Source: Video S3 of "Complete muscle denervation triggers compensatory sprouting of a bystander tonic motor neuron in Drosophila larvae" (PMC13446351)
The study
The authors remove or silence identified motor neurons in Drosophila larvae and examine a neighbouring spared motor neuron, MN1, the muscles and crawling. They focus on four dorsal-longitudinal body-wall muscles (1, 2, 9 and 10), each normally supplied by its own tonic motor neuron and a shared phasic one.

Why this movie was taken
It is one of the baseline conditions, in which MN1 is not spared. The light-gated chloride channel GtACR1, used to silence neurons acutely, is expressed with LexA drivers (CQ, 27E09, 94G06) in all tonic and phasic motor neurons of these four muscles; the larva was fed all-trans retinal (ATR+). Muscles express the calcium sensor GCaMP6f (44H10 enhancer), shown in false colour, apparently dark blue/purple for low and orange/yellow for high signal. An intact third-instar larva is held under a coverslip on agarose and imaged with a 5x objective during peristalsis. A title card opens the file. Individual muscles are not labelled in the frames seen; body orientation, frame interval and scale are not stated for the movie.

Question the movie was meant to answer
During peristaltic movement, which body-wall muscles, if any, change in calcium signal or length, and when?

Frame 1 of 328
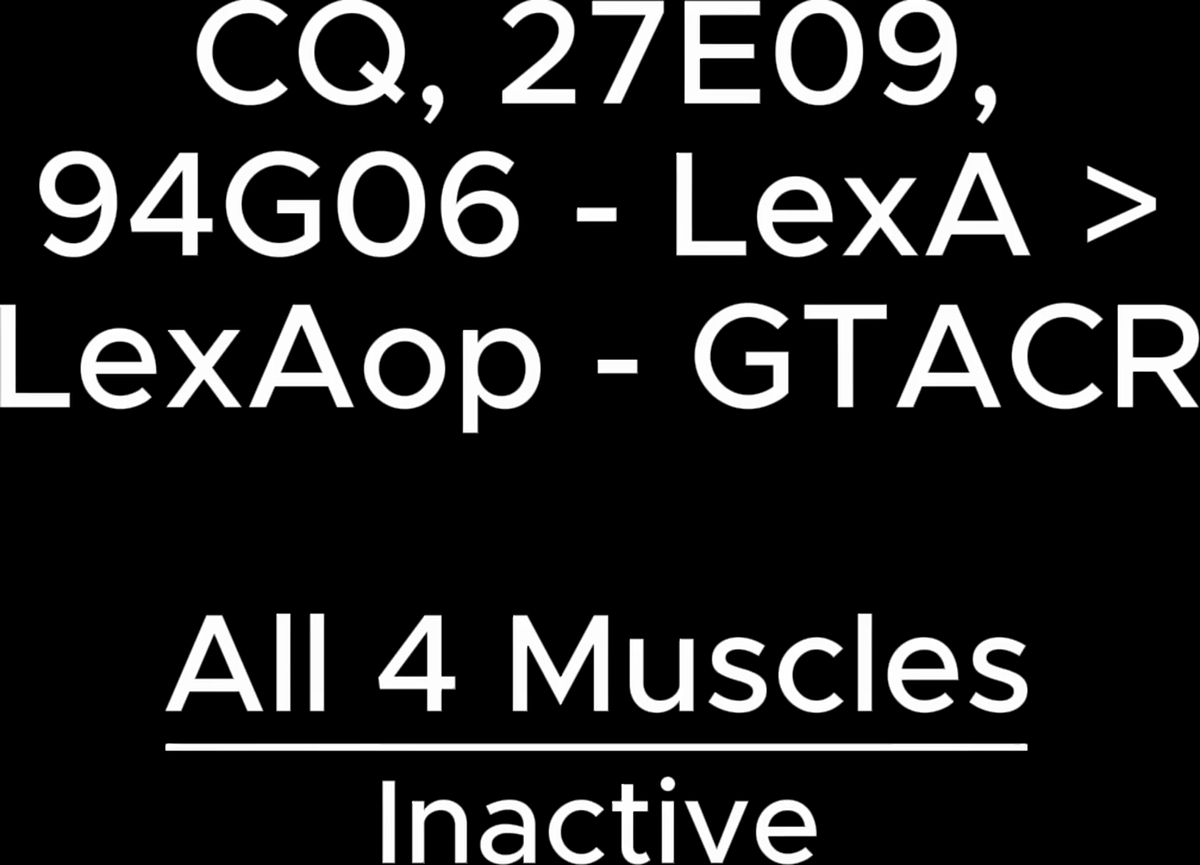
In a crawling larva, a wave of muscle contraction passes from segment to segment, driven by motor neurons in the ventral nerve cord. In each hemisegment the dorsal-longitudinal muscles 1, 2, 9 and 10 shorten the body wall. Each receives its own tonic (type Ib) neuron plus a shared phasic (type Is) neuron, and both release glutamate. From other work, glutamate depolarises the fibre, voltage-gated calcium channels open, and calcium triggers contraction, so muscle GCaMP6f normally brightens as its segment shortens.

Here both inputs are the target. With retinal supplied, light opens GtACR1, and chloride conductance should hold the neurons below spike threshold; the light exciting GCaMP6f probably opens the channel too. If silencing is complete, these four muscles should lose their calcium rise even as a wave passes. Length is a weaker test, because untargeted ventral and lateral muscles keep their own motor neurons and could deform silent fibres passively. With MN1 silenced as well, this sets the floor against which a spared MN1 can be judged.

No tissue is visible yet: the opening card gives only the genotype and "All 4 Muscles Inactive", which states the intended condition, so the muscles' actual state remains to be seen.

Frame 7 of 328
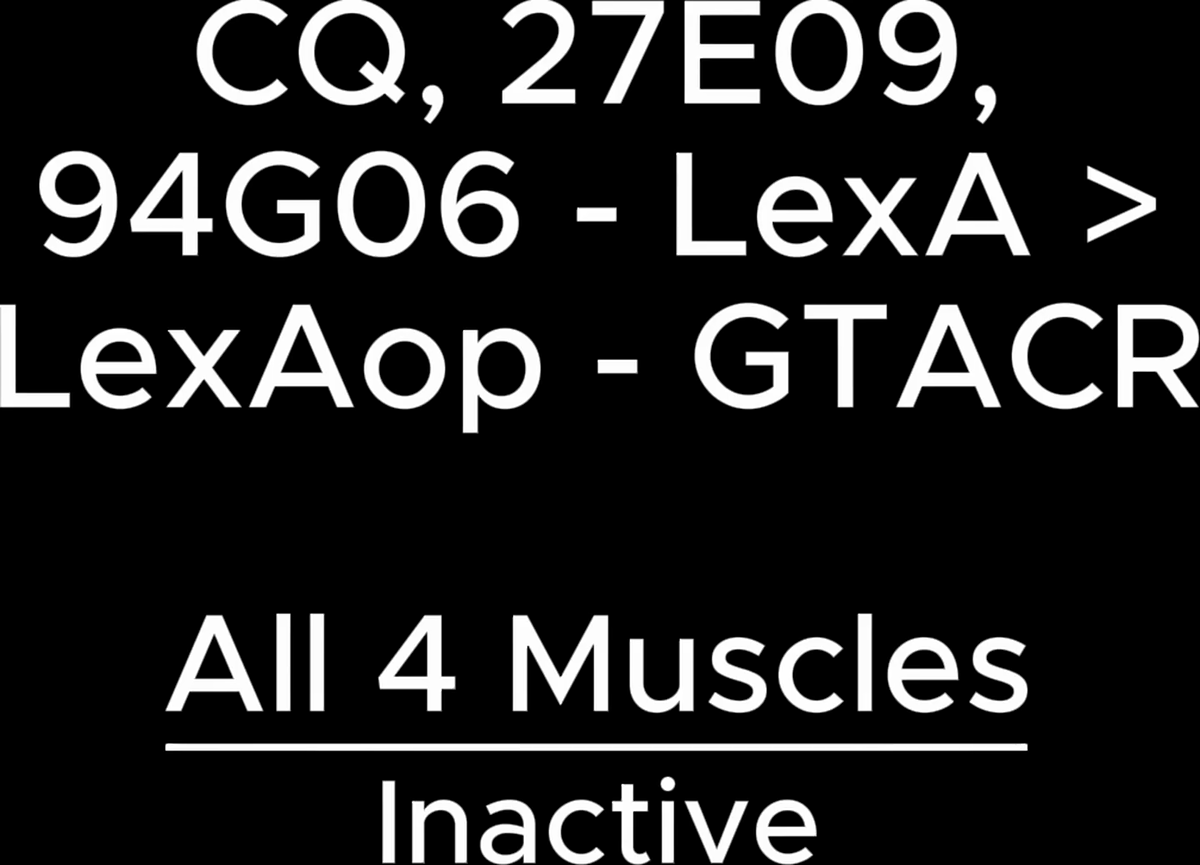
The larva and its muscles are still out of view: the title card stays unchanged through frame 7, so this interval says nothing about calcium or length in muscles 1, 2, 9 and 10, and "Inactive" remains a label to be tested.

When the recording starts, the fibres' resting GCaMP6f level will matter as much as any wave. Chloride flow through GtACR1 should stop motor neuron spikes without acting on the muscle itself, so silenced fibres should stay dim but visible. One caution from other work is that GtACR1 can depolarise axon terminals where internal chloride is high, and can then trigger some transmitter release. A brief or local calcium rise in a target muscle would therefore not by itself prove that its neuron escaped silencing; a rise that travels in order from segment to segment would point more strongly to residual motor drive.

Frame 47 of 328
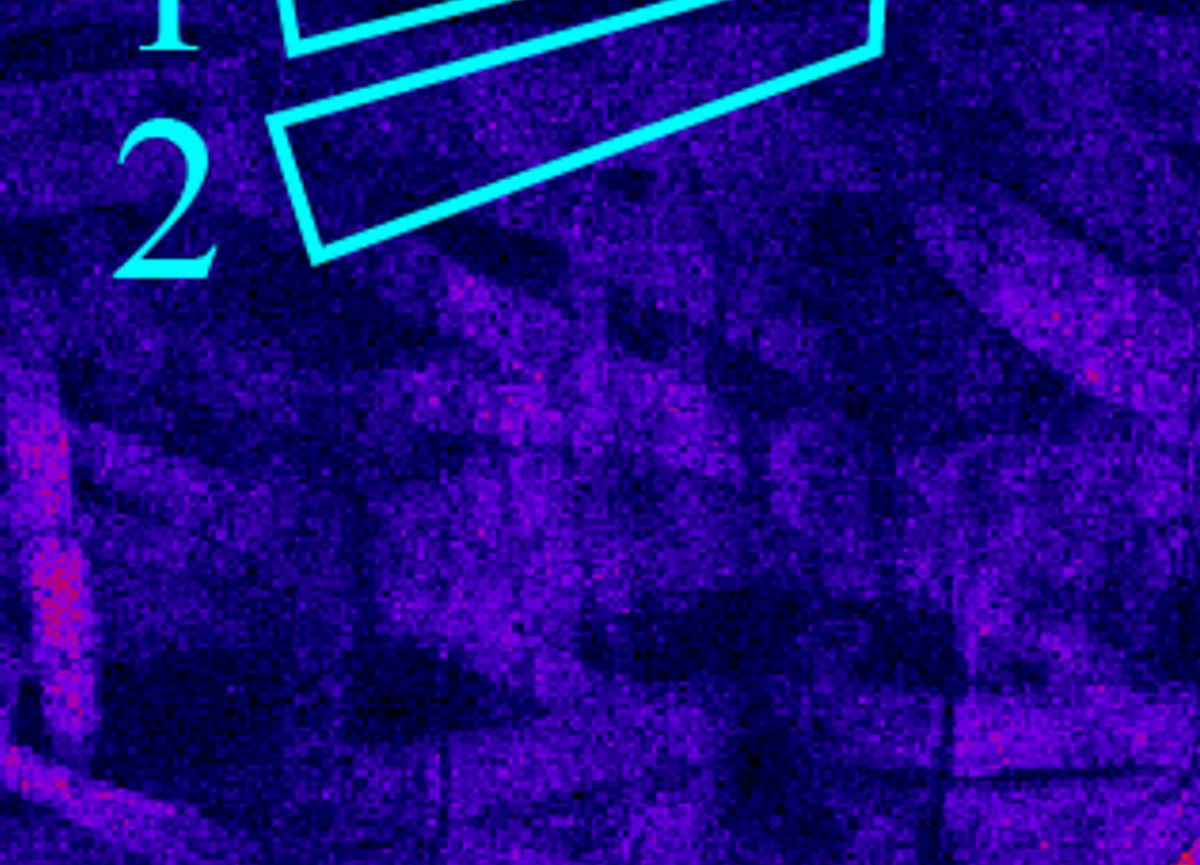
The dorsal muscles are now in view and look close to rest: the outlined fibres, whose numbers presumably mean muscles 1 and 2, hold low GCaMP6f signal, as expected if GtACR1 keeps both their tonic and phasic neurons from firing. The tissue still fluoresces faintly, so the sensor is present and a calcium rise should be detectable.

The strongest signal comes from a narrow, strap-like fibre running steeply across the direction of the outlined muscles. Its shape and orientation suggest a transverse muscle of the lateral body wall, which would keep its own untargeted motor neuron. It could be active, but one frame cannot separate raised calcium from more sensor or better focus. Moderately bright bands lie lateral to muscle 2 and slant across its direction, so they probably belong to other muscles; muscles 9 and 10 are not marked here.

With no earlier tissue frame, neither shortening nor a wave can be judged. Low signal in muscles 1 and 2 could equally mean a pause between waves; the test is whether they stay dim while neighbours contract.

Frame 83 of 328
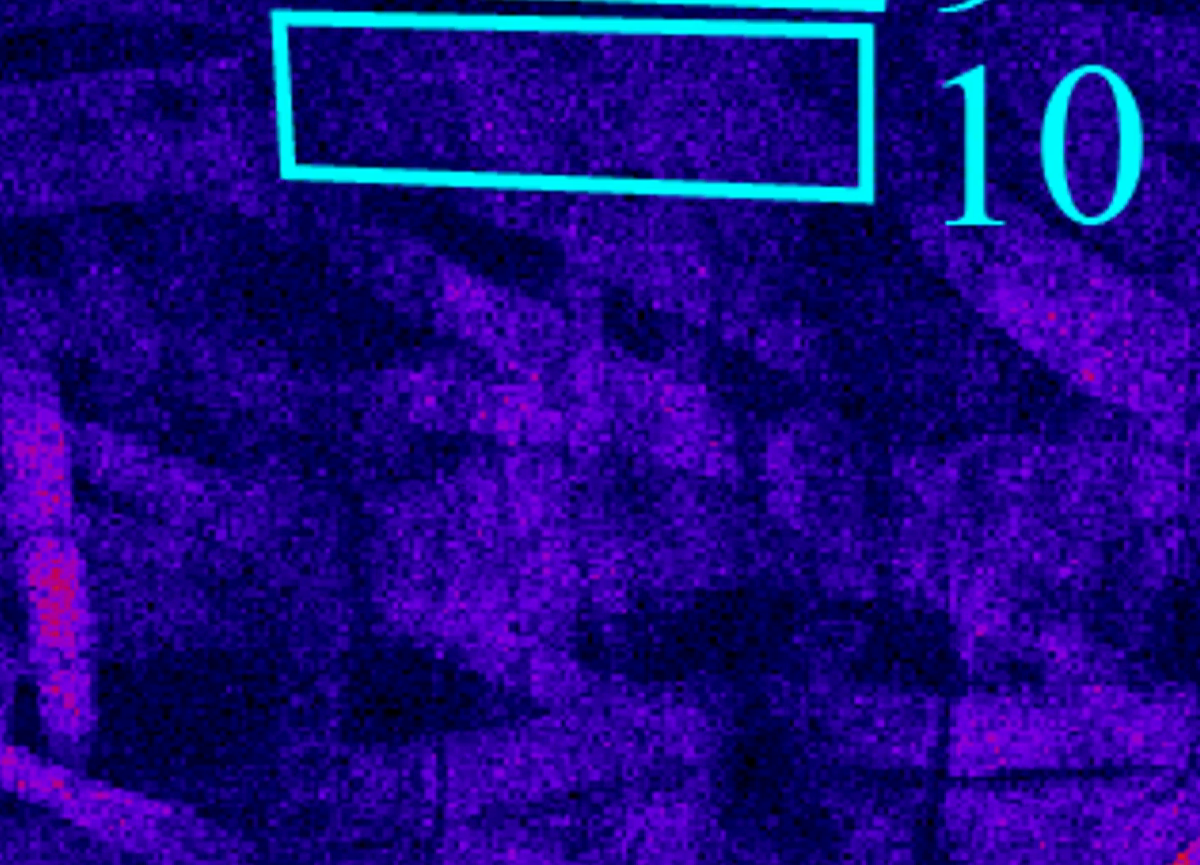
The four target muscles overlap at an angle, and none shows a calcium rise here. The outlines now mark muscle 10 and the edge of 9, which supports reading the numbers as muscle identities. Muscle 10's outline crosses the area given to muscle 2 in a different direction, as expected if the two pairs lie in separate layers of the dorsal body wall; which layer is closer to the cuticle cannot be told from this view. GCaMP6f signal from the overlap therefore probably mixes both fibres, but because it is low, neither can be strongly active.

The moderately bright bands lie lateral to muscle 10, outside its outline, as other muscles would.

The strap-like lateral fibre keeps its length and signal. The fine speckle persists unchanged, so this is one image held for labelling. Its stillness then shows neither sustained silencing nor a pause between waves; a wave must still reach this segment.

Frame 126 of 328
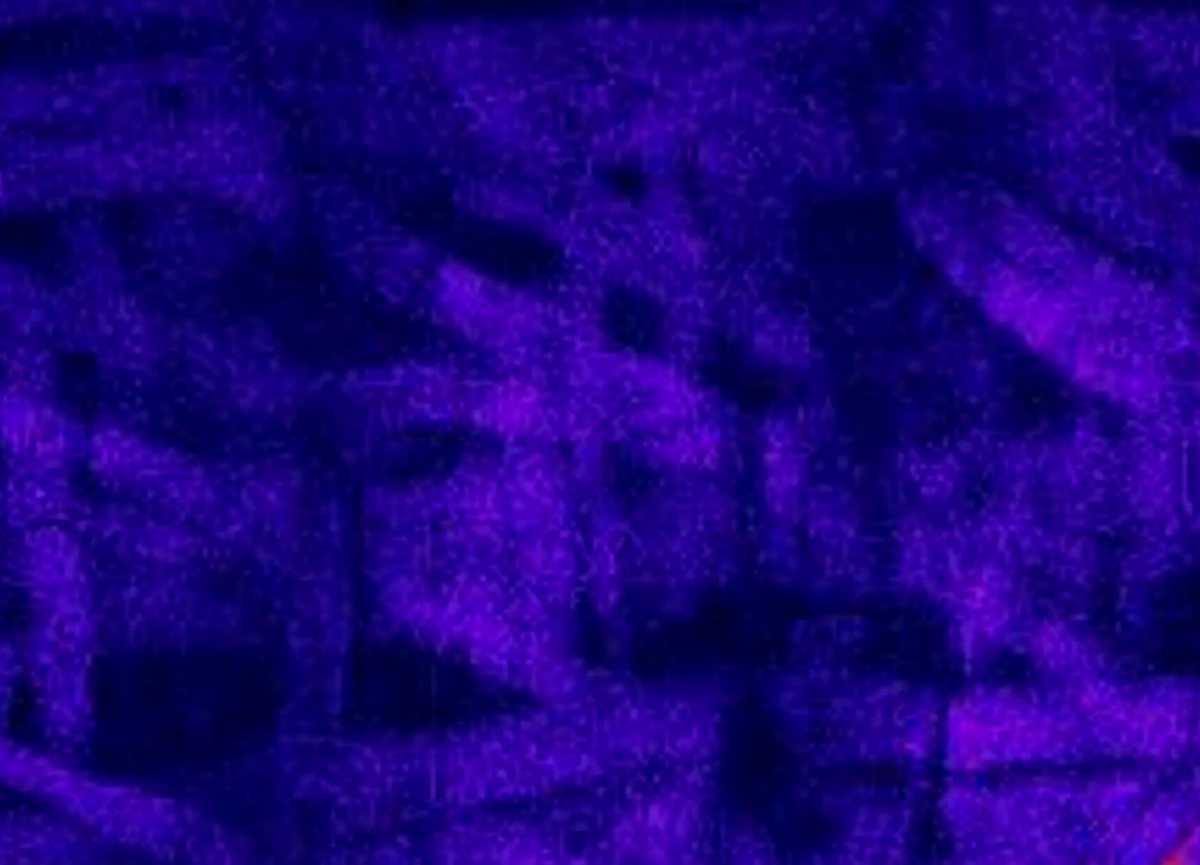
The lateral strap-like fibre is clearing calcium, while the four silenced muscles stay near rest. The labelled image holds through frame 118, and live recording follows from the same view. The strap is still the brightest fibre at frame 119, but its GCaMP6f signal falls by about a third by frame 122 and to about half by frame 126, near that of its neighbours. A fibre beside it fades slightly too, while the bands in the middle segment keep their signal, so bleaching or a change in illumination is unlikely. More sensor alone would not fade this fast, which makes earlier activity in this fibre likely, perhaps the end of a preceding wave. Probably its motor neuron stopped firing and pumps returned calcium to the sarcoplasmic reticulum, although a slight focus shift could also contribute.

Where muscle 10 was outlined, signal stays low, with no clear rise or shortening. The gaps between fibres hardly move, so no peristaltic wave has reached this segment. The target muscles' quiet therefore still fits either silencing or a pause.

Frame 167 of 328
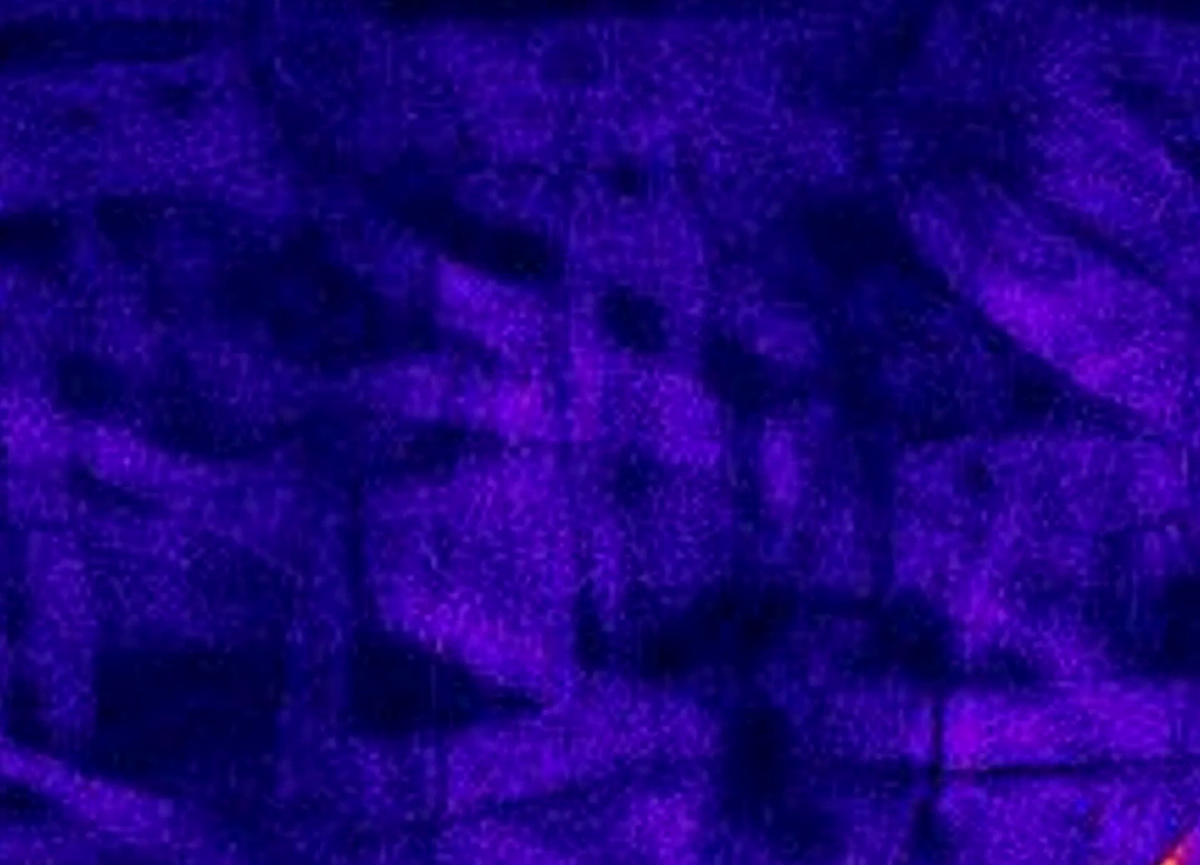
The segments in view stay at rest for nearly all of this interval; only at its end, from about frame 162, do a few fibres cut off at the field's edge brighten by roughly a quarter. That small rise holds over two successive images, so it may be the first motor drive reaching the field. Elsewhere the broad lateral fibres keep their moderate GCaMP6f signal, with only flicker-sized fluctuations, and the gaps between fibres keep the same spacing. The lateral strap decays a little further and does not recover, which fits a fibre that has relaxed.

Because the untargeted muscles of the middle segment are quiet too, the stillness of muscles 1, 2, 9 and 10 cannot yet be credited to GtACR1. The ventral nerve cord is probably between waves, or a wave is in another segment. The steady lateral signal more likely reflects sensor level and fibre overlap than ongoing drive.

A sliver at the field's edge is the brightest structure and fluctuates; it could be an active fibre or autofluorescent tissue, and too little is visible to tell.

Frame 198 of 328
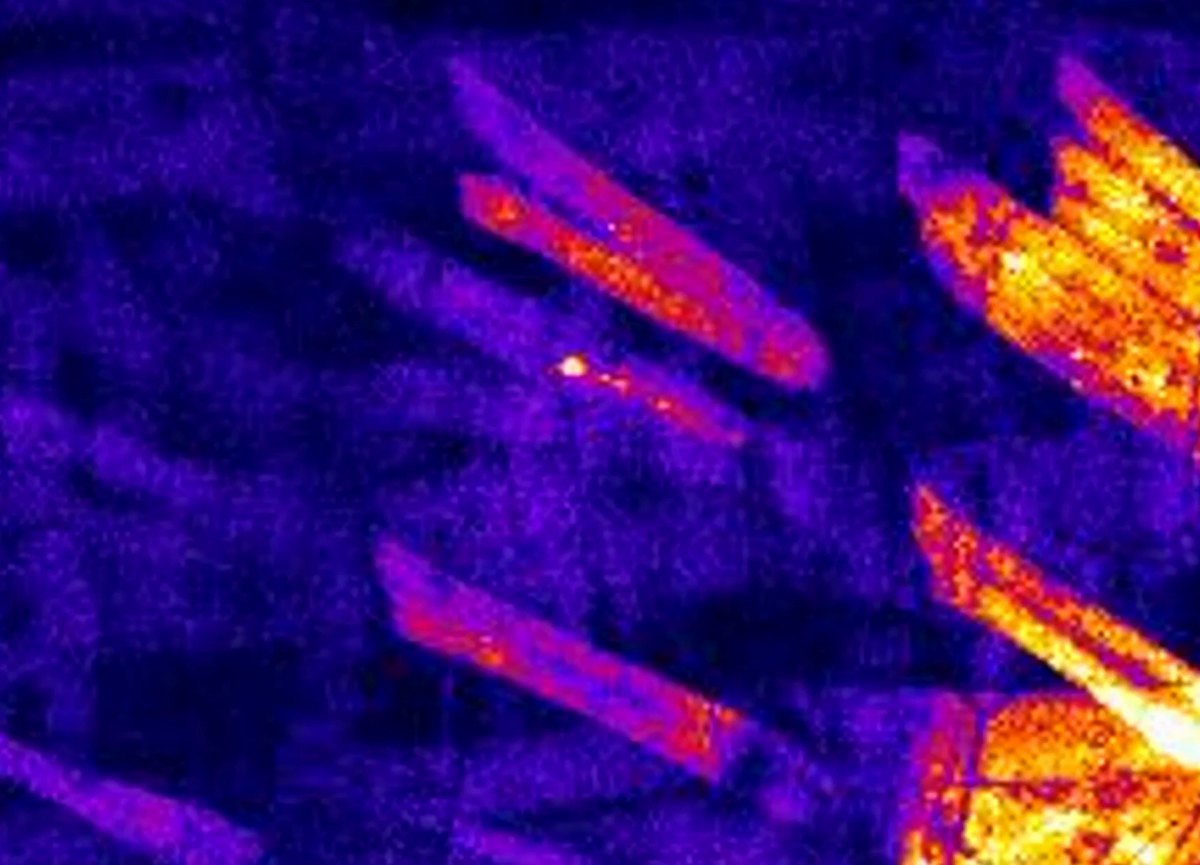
Motor drive has now reached this region: untargeted oblique muscles switch from rest to strong calcium signal, while much of the tissue between them stays dim. The edge group that had begun to brighten and a fibre well lateral to it climb first, slowly from about frame 170 and faster from 182. Between frames 190 and 198, GCaMP6f jumps across several more fibres, brightest in that side's segment, weaker in the matching fibres next door and only just starting in one fibre beyond. This gradient fits a peristaltic wave entering from that side, and shows that the earlier quiet was at least partly a pause.

The fibre ends and gaps have barely moved, so calcium is rising before obvious shortening, as expected if spikes trigger calcium entry and force follows.

Among the brighter oblique fibres, one narrow fibre is faint except for an intense spot and a string of puncta. These may be synaptic sites, where glutamate receptors admit calcium locally. This fibre lies lateral to where muscles 2 and 10 were outlined and slants the other way, so it is probably an untargeted oblique. The part of the dorsal band free of obliques shows no rise.

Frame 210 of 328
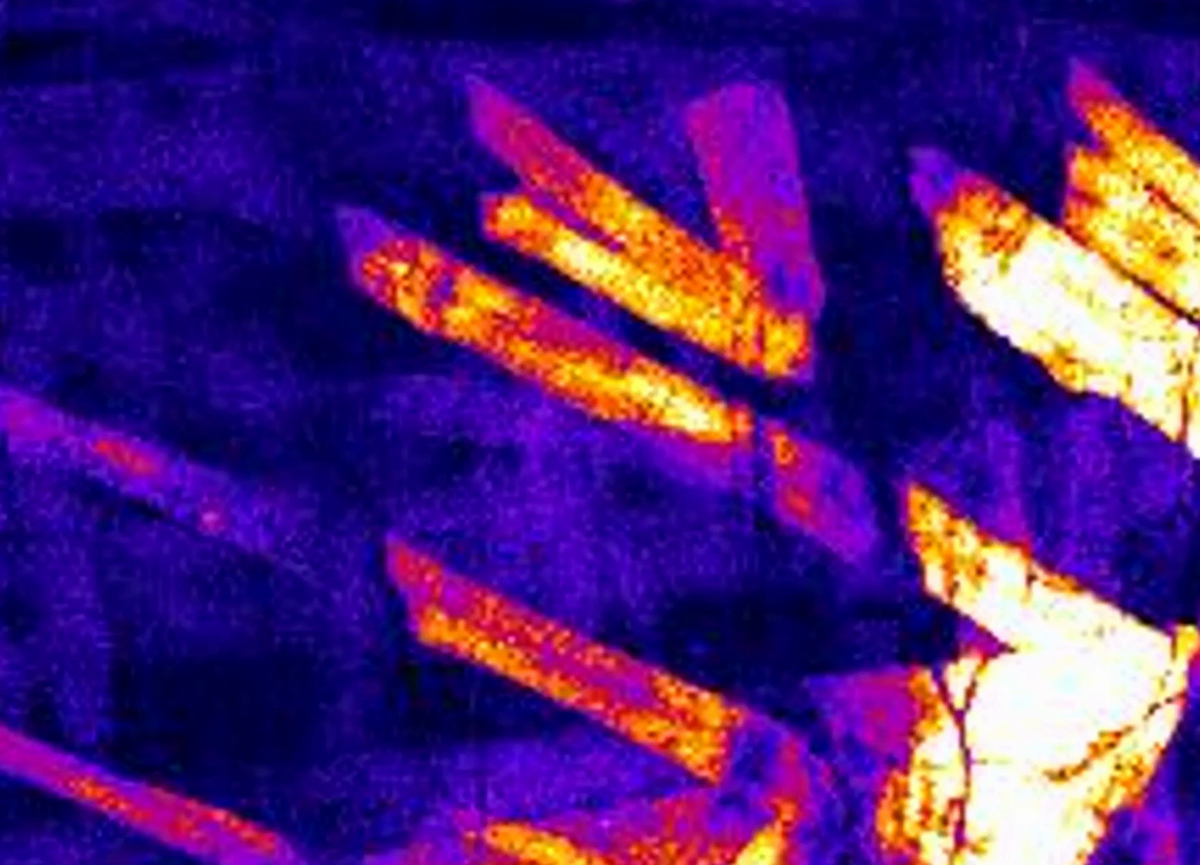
The wave is recruiting this segment's muscles in turn. Oblique fibres in the entry-side segment reach the display's ceiling while their neighbours in the next segment climb to several times rest. The narrow spotted fibre brightens around its puncta by frame 202, then along most of its length by 210. This fits local synaptic calcium entry followed by wider fibre activation, and in the next segment a dim fibre now shows similar spots.

A short, broad strap at the dorsal end of the obliques, absent at frame 206, is lit by 210. Its position suggests muscle 18, a dorsal transverse fibre, rather than the lateral transverse group. In other larval work transverse muscles tend to be active after longitudinal ones (PMC6994239), and the lateral transverse motor neurons are held back by a GABAergic interneuron (PMC4980426); whether that delay applies to this strap is not known here.

Several fibre ends in the entry-side segment draw in slightly, so shortening may be starting, lagging behind calcium. The dorsal band where muscles 1, 2, 9 and 10 lie stays at its resting level wherever active obliques do not cross it. That is better evidence for silencing than the earlier pause, because drive is now reaching the same segment.

